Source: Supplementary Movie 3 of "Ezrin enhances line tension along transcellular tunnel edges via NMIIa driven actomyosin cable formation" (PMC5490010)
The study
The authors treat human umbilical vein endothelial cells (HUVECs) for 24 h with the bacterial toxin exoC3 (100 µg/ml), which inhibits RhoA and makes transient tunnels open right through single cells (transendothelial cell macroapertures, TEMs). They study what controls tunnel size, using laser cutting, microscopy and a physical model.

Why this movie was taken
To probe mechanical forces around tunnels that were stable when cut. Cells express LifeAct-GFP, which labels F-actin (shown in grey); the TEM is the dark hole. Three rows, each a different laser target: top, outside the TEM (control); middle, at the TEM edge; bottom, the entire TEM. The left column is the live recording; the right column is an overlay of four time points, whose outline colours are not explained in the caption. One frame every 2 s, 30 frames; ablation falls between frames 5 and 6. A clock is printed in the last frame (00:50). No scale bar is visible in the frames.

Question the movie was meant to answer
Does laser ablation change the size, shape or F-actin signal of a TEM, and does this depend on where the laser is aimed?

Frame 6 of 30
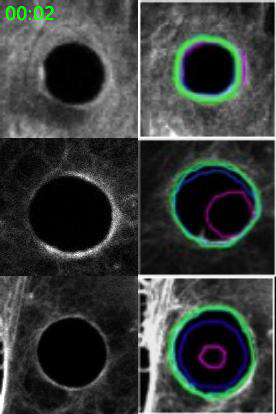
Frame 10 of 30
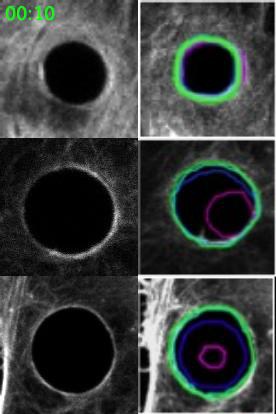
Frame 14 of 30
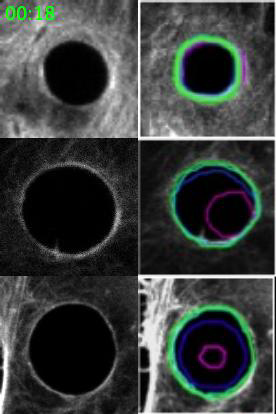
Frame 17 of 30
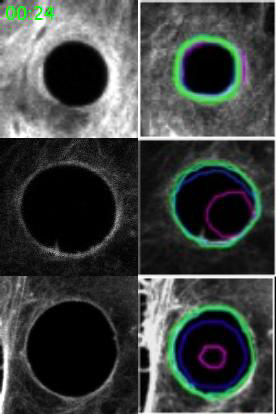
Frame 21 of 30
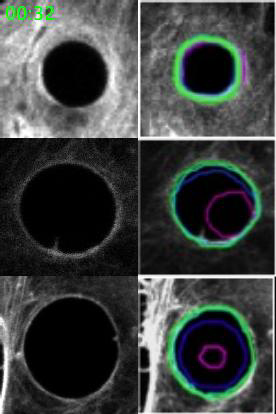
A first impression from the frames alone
Discrete F-actin points resist or lag behind the retreating rim. Frames: a faint knob appears by about frame 17. Its tip stays nearly fixed while the edge on both sides retreats, it brightens late, and other small spots appear on the rim near the end. Inference: the rim may be pinned at adhesions or retraction-fibre roots, so that widening is slowed point by point as well as by a continuous cable. Actin may build up at these loaded points, or they may seed the protrusions that later close the tunnel.

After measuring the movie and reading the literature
Stuck actin spikes stay behind as tunnels widen
As a laser-cut tunnel through an endothelial cell widens, its edge leaves behind small actin spikes, many of which stay in place and brighten like retraction fibres, but in the one tunnel tested for it the spike held back only the edge right beside it.

What is untested comes first. No membrane dye, adhesion marker or perturbation was imaged, so whether these spikes are glued to the substrate, and whether actin fills an existing strand or drives a new protrusion, cannot be settled here.

What is seen is solid for one knob. After the whole edge is cut, the tunnel in the bottom row widens from about 10 to 50 px in radius. A knob emerges as the rim passes at frames 16-18. Its brightest point stays within a pixel to frame 30 while the rim on either side retreats 3-6 px, leaving it about 7 px inside the rim against noise of 0.3 px. It brightens while the median rim does not. Drift is excluded. Two later spots are marginal.

Similar spikes occur in all five ablated holes that widened: two in this movie, and one each in Movies 4, 7 and 9. They are absent from the control row and from a spontaneous opening in Movie 2, apart from one transient bump; the control rim moved only 3 px, so this is a weak test. A tracker followed 19 spikes in four holes. The inner end stayed within about 5 px in 12, and in 9 it stayed put while the rim drew away; 7 moved 6-28 px. Signal rose in 15. The tracker missed the short bottom knob.

The best reading is a nascent retraction fibre that gains actin. Evidence against it is real: the middle-row spike and the Movie 4 strand extend inward while the rim is nearly still, as a filopodium would. A fixed grey threshold could also produce that as a strand brightens.

The stronger claims are not supported. In the one tunnel measured, excess lag is limited to about 10 degrees either side of the knob, so this point does not slow the opening as a whole. In Movie 9 the closing wave starts on a spike-free stretch before spikes appear, and in Movie 4 it starts away from the fibre. Many strands appear in the NMII-depleted tunnel, the widest seen, but that is one cell with a confounding knockdown.

The paper prints these strands without comment in Figs 2a, 2c, 2f, 4d and 5d, and keyword reads of text and supplements found no discussion. Retraction fibres with fixed or slipping tips are known at outer cell edges. What remains is a familiar structure in a new place, of modest interest.

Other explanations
(a) Actively growing filopodium: about 22%. For: inward creep of visible ends in the middle row and Movie 4, and of the bottom tip after frame 27. Against: fixed bottom tip in frames 16-27; 9 of 19 ends fixed with receding rim. The two may follow each other. (b) Laser debris: about 3%; the bottom knob appears ~20 s after the cut and far from the original edge (R 10 then 44 px), and spikes lie away from the cut in Movies 7 and 9. (c) Actin spot or fold carried by the rim: about 3%; the knob does not move with the rim. (d) Drift or noise: <2%. (e) Pinning that limits the whole tunnel: about 5%; no wide lag in the one tunnel measured. Movie 7 widens most with many strands, but NMII loss confounds this.

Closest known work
Nearest opened: PMC10165398 (keyword passages), retraction fibres left by rounding cells, tips staying in place in mitosis and slipping on enzymatic detachment. Same: strands left by a retreating edge, some ends fixed and some moving. Different: outer cell edge, no toxin or tunnel. Left as new: the setting inside a tunnel through a cell, and the count of fixed and moving ends. PMC5490010 (source, opened): shows the strands unlabelled. PMC10959525 (keyword passages): tunnel size and caveolin; no match for retraction fibres, filopodia or pinning. Seen only as search abstracts: PMC2682576 (long extensions need actin), PMC7614879 (mitotic retraction fibres), PMC4167701 and PMC5651867 (filopodial adhesion and growth). Searches 26-29, 31-34 and 37 found no report in TEMs; these match titles and abstracts only, and the MIM and ventral-lamellipodia papers were not found or read.

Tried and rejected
Drift (the far-right patch shifted up to 1.6 px vertically and was unusable as a reference). Broad pinning. Seeding of closure. First Movie 7 line slipped off the strand; the replacement band has an empty-hole control reaching 5-15 grey, because that line crosses another strand, so strand values below 15 are not signal. Adding a tracker lowered my earlier statement: ends are fixed in 12 of 19, not generally. Tracker limits: fixed thresholds, broken tracks, missed bottom knob, and no Movie 4 second-cut tracks. Movie 7 mask failed at frame 1; Movie 2 frame 14 segmentation failed and one 2.7-px deviation at frame 18 was transient.

